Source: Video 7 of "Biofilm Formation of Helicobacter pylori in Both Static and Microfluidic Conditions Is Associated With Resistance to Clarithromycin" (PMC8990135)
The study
The authors compare clinical H. pylori strains with different antibiotic resistance profiles (clarithromycin, metronidazole, levofloxacin), measuring biofilm in static plates and in microfluidic channels, and autoaggregation, meaning the clustering of cells with each other.

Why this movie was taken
It belongs to a set of time-lapse recordings, one for each of six selected clinical strains, used to measure autoaggregation in real time. The strain is not labelled in the frames; from the file order it is probably 2L (resistant to levofloxacin only), but this is unsure. Live bacteria (about 10^8 CFU/mL) in BHI broth with 2% fetal calf serum sit in a Bioflux microfluidic plate with the flow switched off, at 37°C in microaerophilic conditions. Green is the non-toxic CellTrace CFSE dye, added to make the bacteria visible; they were incubated with it for about 10 min before filming. Single panel, inverted fluorescence microscope, one picture per minute for 1 h. No clock or scale bar is visible in the frames shown.

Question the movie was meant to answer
How does the part of the field covered by bacteria, single or clustered, change over one hour without flow, if at all?

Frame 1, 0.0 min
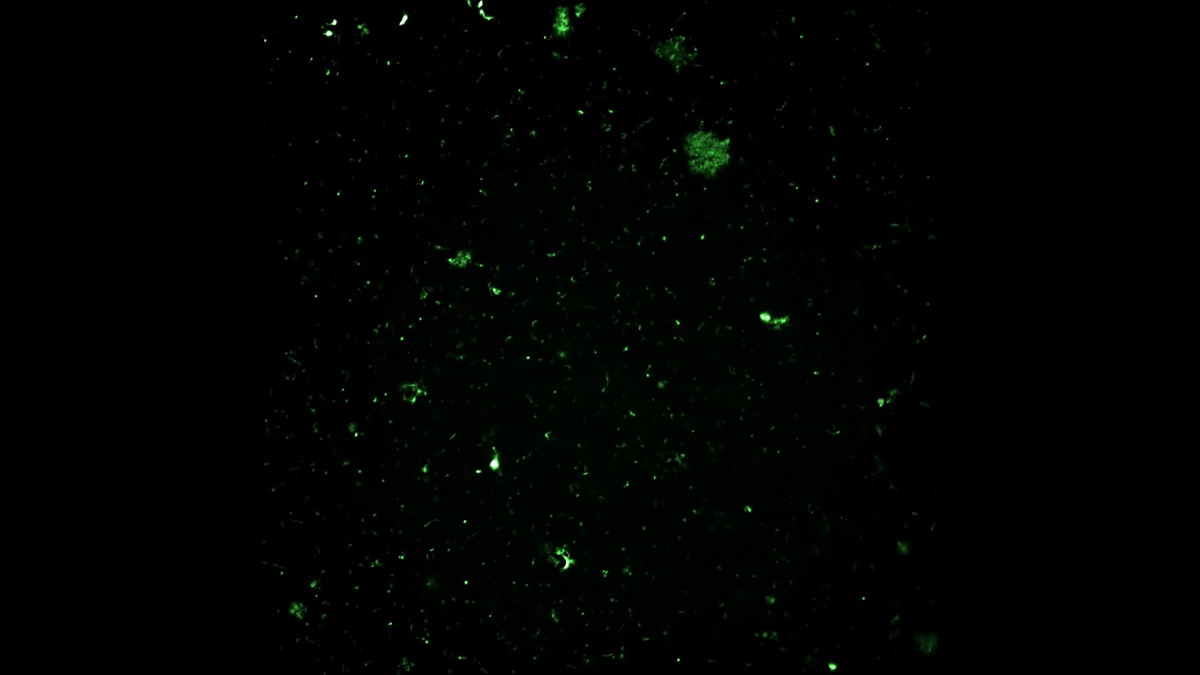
The system is a population of Helicobacter pylori, the spiral gastric pathogen, settling and meeting in still broth. Each cell normally swims with a tuft of sheathed polar flagella. In other work on a laboratory strain, cells aggregate through surface proteins, needing the outer membrane adhesins AlpA and AlpB but neither flagella nor motility, and aggregation looks like an early step toward biofilm although the aggregates themselves were no more antibiotic-tolerant than single cells (PMC13393416); shed vesicles and flagella have been linked to the later biofilm matrix (PMC2749055, PMC6212823). CFSE enters cells, is trimmed by their esterases and binds intracellular proteins covalently, so it reports where bacterial material is, not who is dividing or alive at a later time. With the flow off, encounters depend on swimming, diffusion and sedimentation, and the movie tests whether they add up to more covered area in an hour.

At the start most bodies are dispersed: roughly 300 single cells or tiny groups lie scattered with wide gaps, some as short curved rods or longer wavy filaments, others as dots that could be coccoid forms, or rods seen end-on. Aggregation has nonetheless already begun, probably during culture, handling or staining, because about a dozen larger groups, including one large rounded cluster packed with cells, already hold about half of the covered area. A few very bright compact bodies may be dense clumps, or heavily stained damaged cells or debris. One frame cannot show which bacteria are swimming and which are attached.

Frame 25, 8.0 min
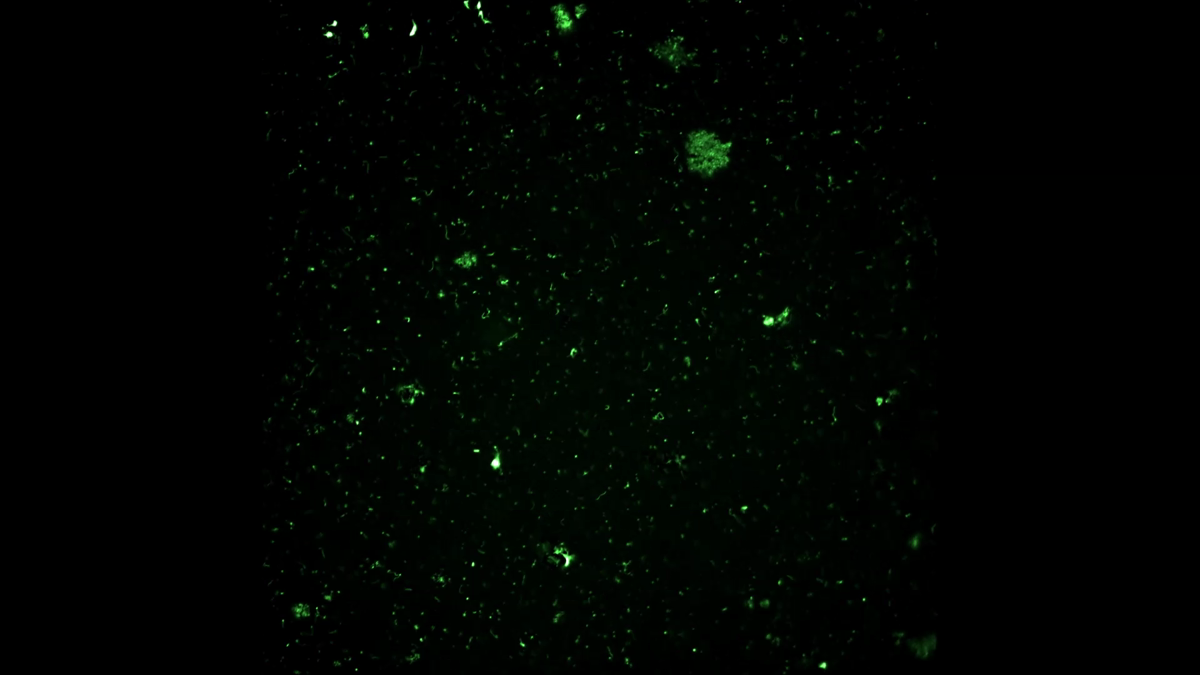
The freely suspended bacteria are probably sedimenting toward the imaged plane faster than they are joining clusters. Scattered bodies rise from roughly 310 to 400, even after allowing for cells already in place brightening by about an eighth, probably as their esterases go on converting CFSE. One small, blurred clump in the middle of the field sharpened within the first 2 min and then stayed in view while creeping sideways, as expected of material settling into focus. Division is an unlikely source, because H. pylori typically takes hours to double (7 to 14 h in one defined medium, PMC3368855).

Most single cells and short filaments change position or shape from one picture to the next, so many are not firmly attached. At one picture per minute, swimming cannot be told from Brownian drift or slow residual fluid movement.

The large rounded cluster keeps its place and nearly its outline, so its cells hold together without visible recruitment. The bright clump to its lower right rearranges its lobes, suggesting a looser, flexible attachment. The early gain in covered area therefore comes mainly from scattered cells rather than cluster growth.

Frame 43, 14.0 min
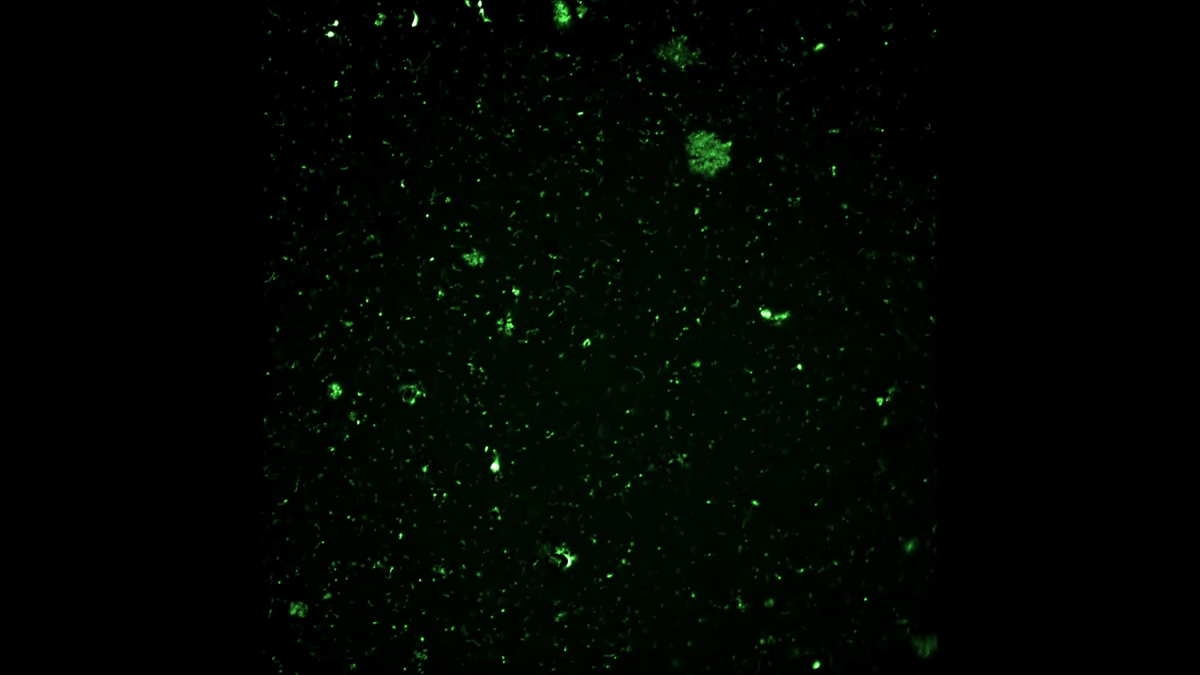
Clusters that formed out of view are now sinking onto the imaged plane, adding covered area as whole packets of cells. Beside the small loose cluster left of centre, a diffuse haze at 9 min resolves by 10 min into a group of several bacteria that then stays put. A second haze, beside the ring-like cluster, becomes a compact clump between 12 and 13 min, and a small blur near the upper right becomes a short, very bright strand between 13 and 14 min. Cells assembling in the plane would more likely join one by one in focus; blur that sharpens within a minute fits a finished aggregate descending. Larger aggregates sediment faster because weight rises more steeply with size than drag. Whether these cells joined before filming or while suspended is hidden.

Scattered cells also become denser, from roughly 400 to 460 bodies, and still add more area than the arriving clusters, so both supplies now run together. The large rounded cluster still shows no clear recruitment. The bright two-lobed clump flattens into an arc around 11 min without breaking, again indicating flexible cohesion.

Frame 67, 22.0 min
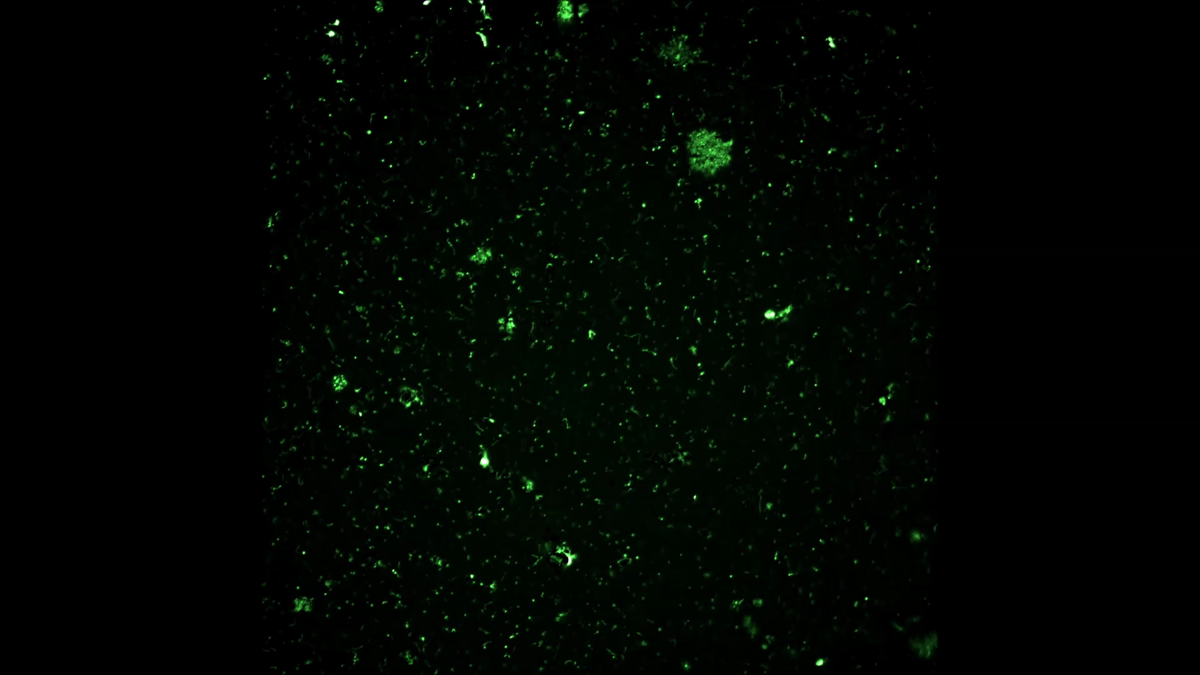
Sedimentation keeps delivering ready-made aggregates. A faint haze below the bright compact body at 16 min is a sharp clump by 17 min, repeating the earlier arrivals, and a short bar-shaped chain appears the same way under the bright chain at the upper edge between about 19 and 22 min. Another blurred aggregate, near the lower right, appears around 18 to 19 min and is still out of focus, so it probably remains above or below the sharply imaged cells. Scattered bodies also keep accumulating, from roughly 460 to 515, so single cells are settling alongside the clumps.

The newly arrived clump and the earlier one beside the ring-like cluster both begin compact, then look more open, with individual bacteria easier to resolve. Their cells may be spreading as the aggregate settles under its own weight, though rotation or further sinking through focus would look similar. Spreading would enlarge the covered area without recruiting any bacteria. Both also drift slightly as units, so cell-to-cell bonds hold while anchorage to the plate seems weak.

Some small associations are flexible: a little group near the loose cluster opens, folds and blurs from minute to minute, and has crept toward that cluster by 22 min as a fainter body, so it probably tumbles rather than simply falling apart. The large cluster still shows no clear growth.

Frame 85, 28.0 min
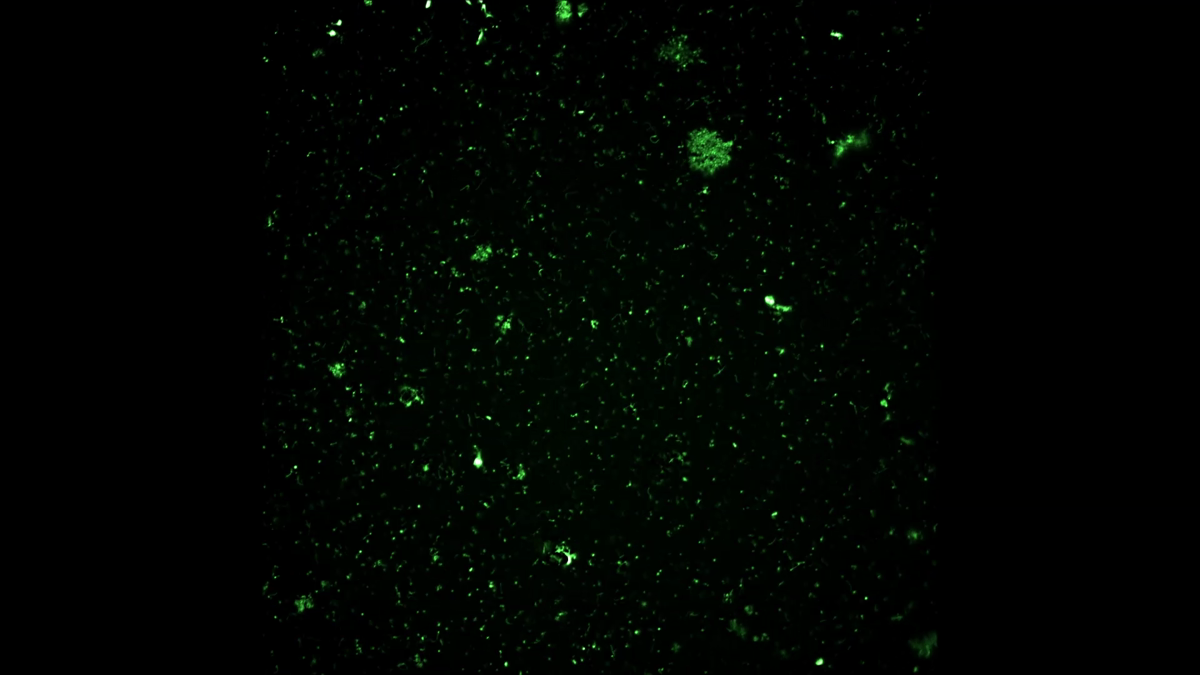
Another preassembled aggregate is reaching the imaged plane, the largest arrival so far. The space to the right of the large rounded cluster holds only scattered cells until 26 min, a wide faint haze at 27 min, and an irregular, branched clump at 28 min. One side of it is sharp and the other still blurred, so the aggregate probably landed tilted or stands several cells deep. A short bright strand also arrives at the right edge, as a haze at 25 min and sharp by 26 to 27 min.

The plate holds the clusters unequally. The large cluster and the ring-like one keep their places, while the two clumps that settled earlier creep in roughly the same direction without breaking up. A small group below the large cluster creeps the same way and more than halves the gap to the cluster's edge, without touching it. A shared direction suggests slight residual fluid movement pushing weakly anchored groups. The bright two-lobed body swings its tail to the other side by 28 min, again showing a flexible joint.

The blurred aggregate near the lower right creeps sideways but stays soft, so it too is weakly held, probably with much of its body out of focus. The large cluster still shows no clear recruitment, and scattered cells no clear increase.

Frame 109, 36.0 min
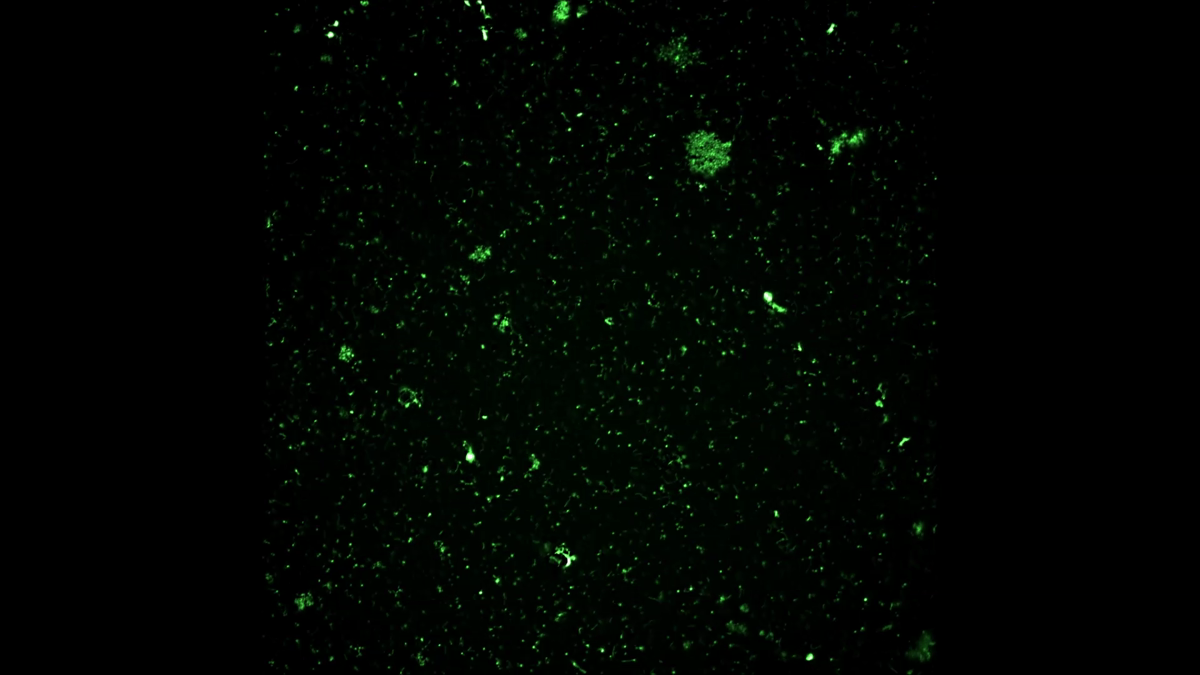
The branched aggregate finishes settling: its blurred side comes into focus by 29 min and the whole clump then stays almost in place, so the landing reading holds. The short strand at the right edge blurs at 28 min, is sharp again from 29 min and keeps pivoting, as a partly tethered group would, and no new large aggregate arrives. The supply of ready-made clusters may be slowing, but single cells have resumed accumulating, from roughly 525 to 570 scattered bodies, and they account for most of a rise of nearly a tenth in covered area.

The earlier idea that slight residual flow pushes the weakly anchored groups is now too simple. The small clump beside the bright compact body keeps creeping one way, while that body holds still until about 33 min, then shifts the opposite way sideways. Such a sudden start suggests that an attachment gave way. Swimming by motile cells within a clump, or rolling about a remaining contact, could explain the differing directions, but neither can be resolved here.

The large and ring-like clusters remain anchored. The small group that crept toward the large cluster slows to a near halt from about 30 min with a narrow gap still between them, so closeness alone has not produced recruitment.

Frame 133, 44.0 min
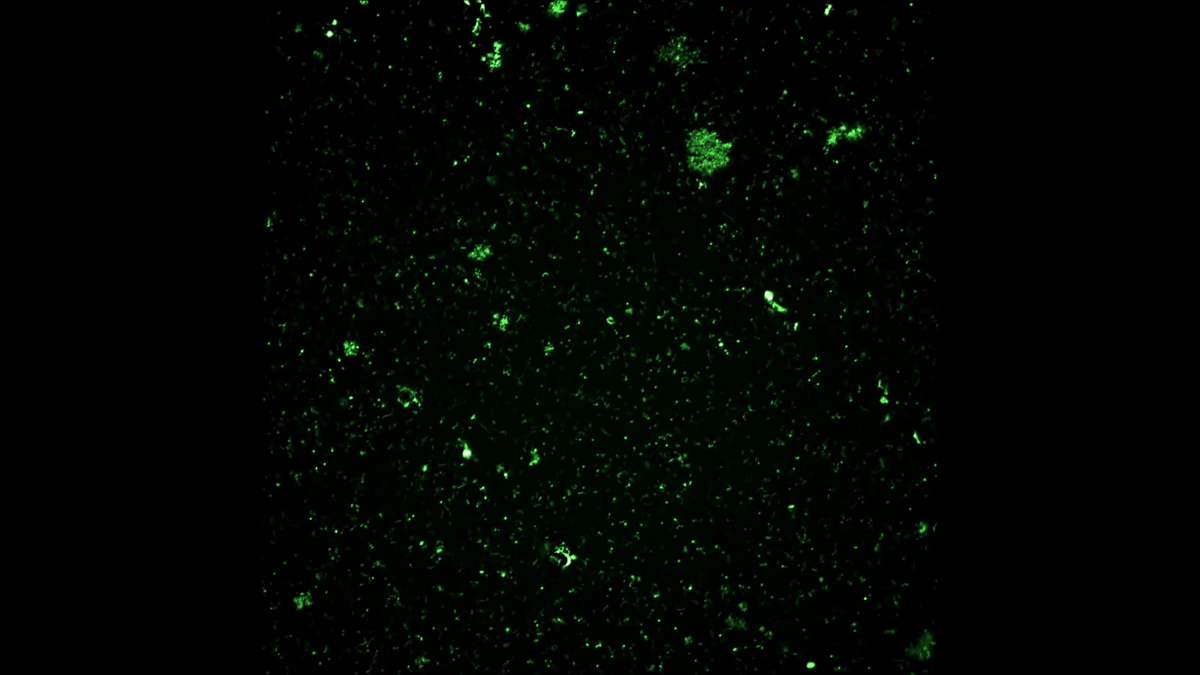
Ready-made aggregates are still sinking onto the plane, so the earlier suggestion that their supply was slowing was premature. Below the bright chain at the upper edge, a round haze at 42 min resolves into a clump of distinct bacteria by 43 min. A smaller one, faint at 43 min, does the same by 44 min to the right of the loose central cluster. As before, blur that sharpens within a minute or so fits a finished clump descending better than cells joining one by one.

Weakly held groups keep creeping while the large and ring-like clusters stay put. The branched aggregate, which I said had settled in place, shifts slightly and turns, so landing did not anchor it firmly. Several loose bodies share its direction but differ sideways, so slight residual flow acting on partly tethered groups is again plausible; motility could contribute.

The large cluster shows no clear recruitment. Scattered bodies rise again, from roughly 570 to 605, and still add more area than the arriving clumps, so covered area climbs slowly by both routes.

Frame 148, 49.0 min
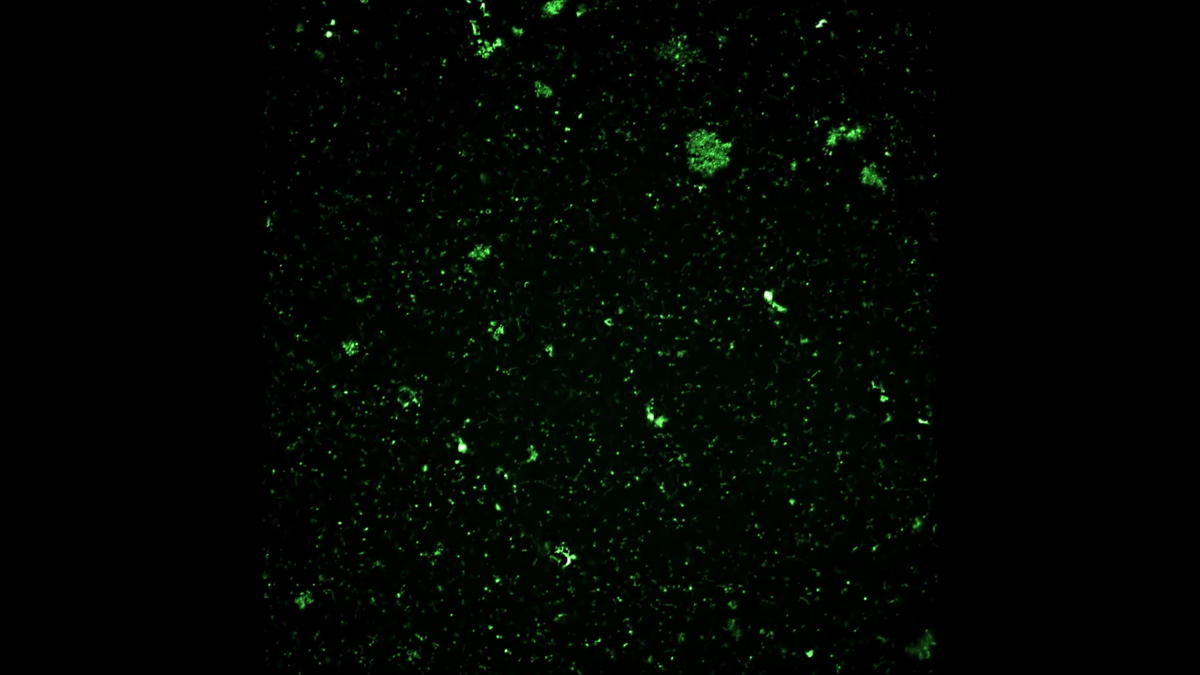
The supply of preassembled aggregates speeds up: three clumps land within about two minutes, raising covered area in a step while scattered cells increase only slightly. One appears below the chain at the upper edge, as a faint haze at 46 min and a clump at 47 min; another below the branched aggregate and a third in the middle of the field are hazes at 47 min and resolved by 48 min. A late cluster of landings fits aggregates still falling from higher in the channel, though continued joining in suspension could also supply them.

The clump that landed beneath the upper chain at 43 min moves up and turns until its outermost cells lie close to the chain's lower end at 48 to 49 min. A dark gap, roughly one bacterium wide, remains between them, so this is an approach between clusters on the plate, not a visible join.

Some weakly held groups still creep while others, including the clump beside the ring-like cluster, barely move, and the large and ring-like clusters stay fixed without clear recruitment. The loose central cluster and the bright compact body share sideways movement but diverge otherwise, so uniform flow alone cannot explain them.

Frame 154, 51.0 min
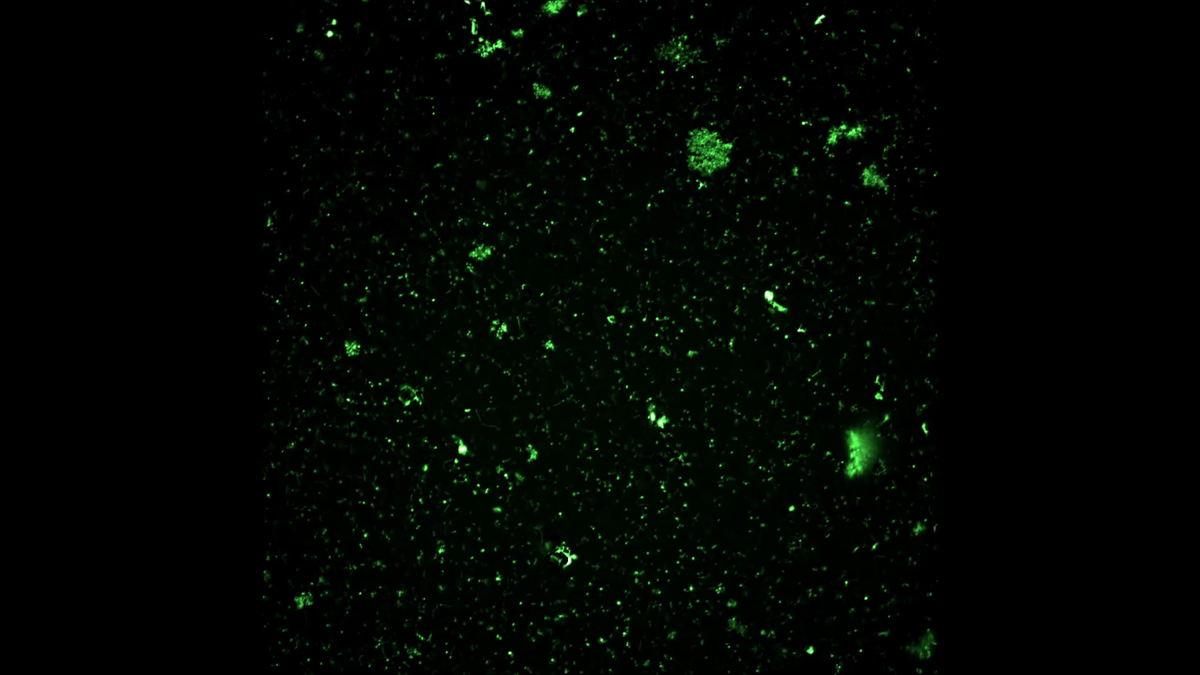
The largest single arrival of the movie is landing: a thick aggregate, about as tall as the large rounded cluster, appears toward the right edge, where only scattered cells lay at 49 min. It is a bright blur at 50 min; by 51 min bacteria along one side are nearly resolved while the other side stays hazy, so it is probably tilted or many cells deep. Surrounding cells are not visibly depleted, so it did not assemble from them.

Its lateness complicates my reading of aggregates simply still falling from higher up: a clump this large should sink fastest and land early. It more likely grew in suspension during the hour, detached from another surface, or drifted in from outside the field.

The clump near the upper chain stays close to it but still with a narrow gap, so adhesion between them is not shown. The short strand at the right edge pivots, consistent with a partial tether. The large cluster still shows no clear recruitment, so covered area jumps through this one delivery.

